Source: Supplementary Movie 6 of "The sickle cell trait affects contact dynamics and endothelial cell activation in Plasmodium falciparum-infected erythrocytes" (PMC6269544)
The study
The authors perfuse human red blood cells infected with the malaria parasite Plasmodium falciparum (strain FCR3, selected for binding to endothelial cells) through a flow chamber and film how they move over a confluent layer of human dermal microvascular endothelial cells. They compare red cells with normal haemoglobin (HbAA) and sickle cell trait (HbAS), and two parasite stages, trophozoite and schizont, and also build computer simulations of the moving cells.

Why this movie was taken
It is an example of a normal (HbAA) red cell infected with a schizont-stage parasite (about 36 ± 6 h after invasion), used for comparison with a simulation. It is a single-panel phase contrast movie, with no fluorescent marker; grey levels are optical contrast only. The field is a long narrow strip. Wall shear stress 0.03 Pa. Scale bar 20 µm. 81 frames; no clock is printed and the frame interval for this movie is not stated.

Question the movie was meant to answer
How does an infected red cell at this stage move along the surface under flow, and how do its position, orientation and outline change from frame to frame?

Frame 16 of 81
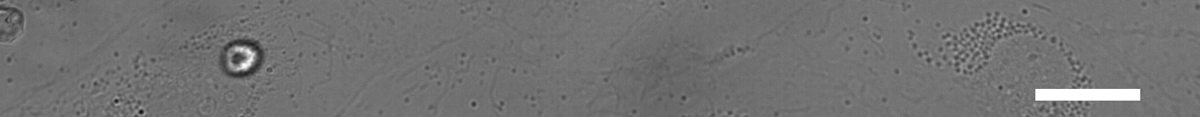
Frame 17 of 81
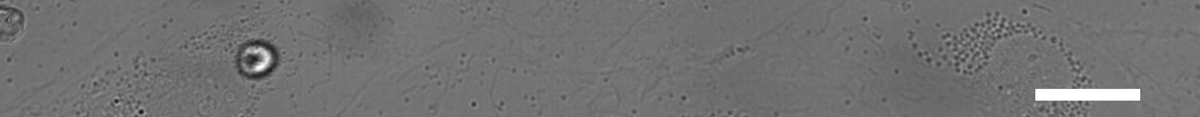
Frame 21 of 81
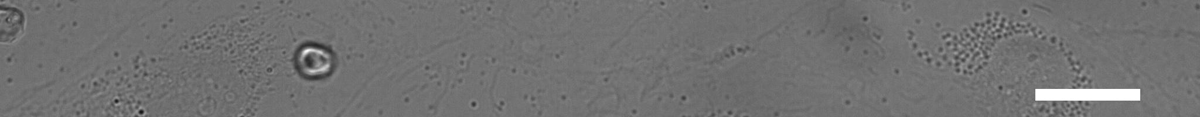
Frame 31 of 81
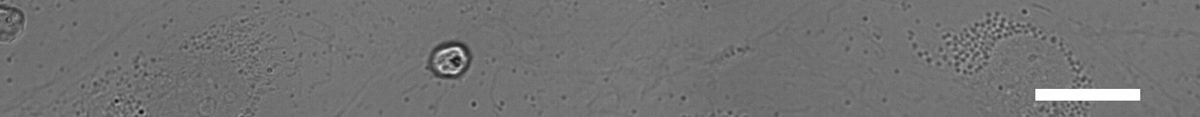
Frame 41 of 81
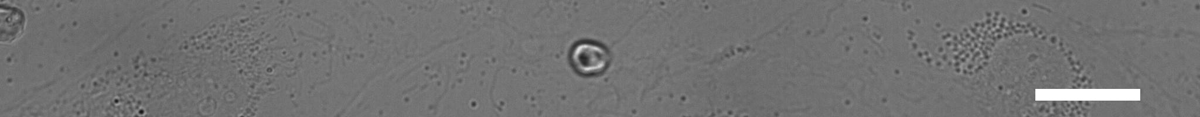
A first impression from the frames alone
The schizont may turn at the rate of a freely suspended cell, which would give the movie an internal clock. Seen: views of the tracked cell recur every 18-19 frames. The defocused cell is oblong with one oblique tilt at 68-69, round at 71-72, oblong with the opposite tilt at 73-78, and compact again at 80-81. If each round-oblong cycle is half a turn, it turns in very roughly 17-18 frames, although it moves about four times faster. Established: in linear shear a free near-spherical body turns at about half the shear rate whatever its height, somewhat slower close to a wall, while no-slip rolling ties turning to speed. Inference: similar turning at very different speeds favours shear-driven turning over bond-driven rolling. Taking 18.5 frames as 4π divided by shear rate gives about 0.68 per frame. That puts the defocused cell about 15 µm up and the schizont centre about 4 µm up before wall correction, so a submicrometre or larger gap is possible. With 0.03 Pa and an assumed water-like viscosity, the frame interval would be near 0.02 s. Only about one and a half cycles of the defocused cell are seen, and a disc does not turn uniformly.

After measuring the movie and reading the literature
"Rolling" malaria cell slides more than it rolls
This malaria-infected red cell turns once in about 0.6 s but travels more than twice as far per turn as a gripping wheel would, so it does not roll without slipping; whether it floats just above the surface or slides on weak bonds is untested, and its turning is not a reliable clock.

The first reader saw two cells at very different speeds turning at similar rates, and proposed a clock. What was seen is there. The schizont shows the same face every 18.5 frames over about four turns, with strong anticorrelation halfway. The blurred cell, 3.8 times faster, goes oblong, round, oblong with mirrored tilt and nearly round, consistent with roughly 17-20 frames per turn if these are half-turns. It is one cell and about 1.5 half-turn cycles; the match may be coincidence.

The clock fails. Fig. 3b time-stamps frames of this movie: 0.13 s is four frames, so 0.0325 s each, not 0.02 s. One turn takes about 0.60 s, only 0.49-0.70 of the free rate at nominal stress and assumed viscosity. Four other schizonts at the same stress take 16-25 frames, and faster cells turn faster.

What survives is narrower. This cell travels 52 um per turn against a circumference of about 19-25 um. In 5 of 5 schizonts, travel per turn exceeds no-slip rolling for any radius from 2.6 to 4.0 um. In 4 of 5 it is near or above the lubrication value for a free sphere touching a wall, 1.84 radii per radian; Movie 2 falls below it at 3.5 um. So no-slip rolling is excluded in these five cells. The cause is not established.

Flow-driven turning without traction is my slight preference (about 50%). Median schizont speed also rises roughly in proportion to wall stress, by eye. Two results stand against it. Turning is slower than free theory predicts unless local shear is below nominal. And in Movie 5 a trophozoite that ends firmly stuck kept travelling 35-41 um per half-turn while it slowed, so slip does not prove absence of bonds. That cell is a disc, so the comparison is imperfect. Sliding on weak bonds stays at about 40%. The decisive control, blocked or knobless schizonts filmed the same way, is not among the movies opened.

The source paper plots speed and brightness and maps dwell time per radian (Fig. 7c, by eye about 0.2-0.45 s/rad, longer than my 0.08-0.13), partly perhaps because each brightness half-cycle is assigned a quarter turn. Its simulated schizonts travel much less per cycle than the real ones, and the authors concede the speed shortfall. In the passages read, travel per turn is not compared with circumference. Loss of the tie between turning and travel is known for HL-60 cells (PMC5349612). The earlier schizont modelling paper could not be opened. I rate this a new case of a known kind.

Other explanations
1. Weak or intermittent adhesion with slip, about 40%. For: turning and speed below the free values at nominal stress; Movie 5 cell slips while slowing to arrest; Movie 2, the slowest schizont, has the lowest ratio, 1.4-1.9 for radius 4.0-3.0 um; a binding-selected line. Against: for a sphere, underside drag should lower the ratio, and here it is above the touching free value unless the radius is 4.5 um or more.
2. No-slip bond-driven rolling, about 2%. It needs about 7 frames per turn; 18.5 measured.
3. Literal first-reader clock (free turning at half the nominal shear rate), about 3%. Predicts 0.29-0.42 s per turn; 0.60 s found, 0.53-0.83 s in the other four.
4. Period wrong by a factor of two, about 3%. Main movie and Movies 2, 10: no positive half-period peak. Movie 4 is weakest (r 0.22; 0.14 in its second half).
5. Schizont/defocused-cell match is coincidence: cannot be excluded (1 cell each).

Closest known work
Nearest opened: PMC5349612 (passages), rotation tracking of HL-60 cells on P-selectin. Same: separates turning from travel and says the two are not tied by radius when contact is lost. Differs: selectin rolling with mostly maintained traction; no malaria. 
PMC4968475 (passages): free spheres and lymphoid cells near a wall; same speed and angular-velocity comparison with theory. Reports faster rotation than Goldman theory, i.e. lower ratios, which weakens gap estimates here. 
PMC7066226 (passages): schizonts roll more stably than trophozoites on CD36; no rotation measurement in passages read. 
PMC9192966 (passages): review of rolling and flipping. 
PMC5425411 (Dasanna 2017, schizont rolling adhesion) and PMC5071704: tried, unavailable; they may already treat slip. PMC3665641: not opened. 
Left as new: travel per turn in 5 published schizont movies exceeds no-slip rolling.

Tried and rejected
Internal clock: rejected (0.0325 s, not 0.02 s; turning rate CV 20% over 5 schizonts). 'Turning independent of speed': against it, turning rises with speed among the 5 (Spearman 0.97, Pearson 0.88) and within this movie (period versus speed r -0.64, overlapping windows). High travel per turn as proof of no bonds: rejected after Movie 5. Earlier statement that four of five are at least 2.1 radii at 3.5 um: corrected, Movie 12 is 2.09 and Movie 2 is 1.60. Defocused-cell height 15 um: only at the derived shear rate; 7.7-11 um at nominal. Movie 10 intensity gives no usable period (weak peaks at 6 and 8 frames, where image correlation is negative); image recurrence at 25 used. Radii were not measured in fluorescence movies; assumed 2.6-4.0 um.

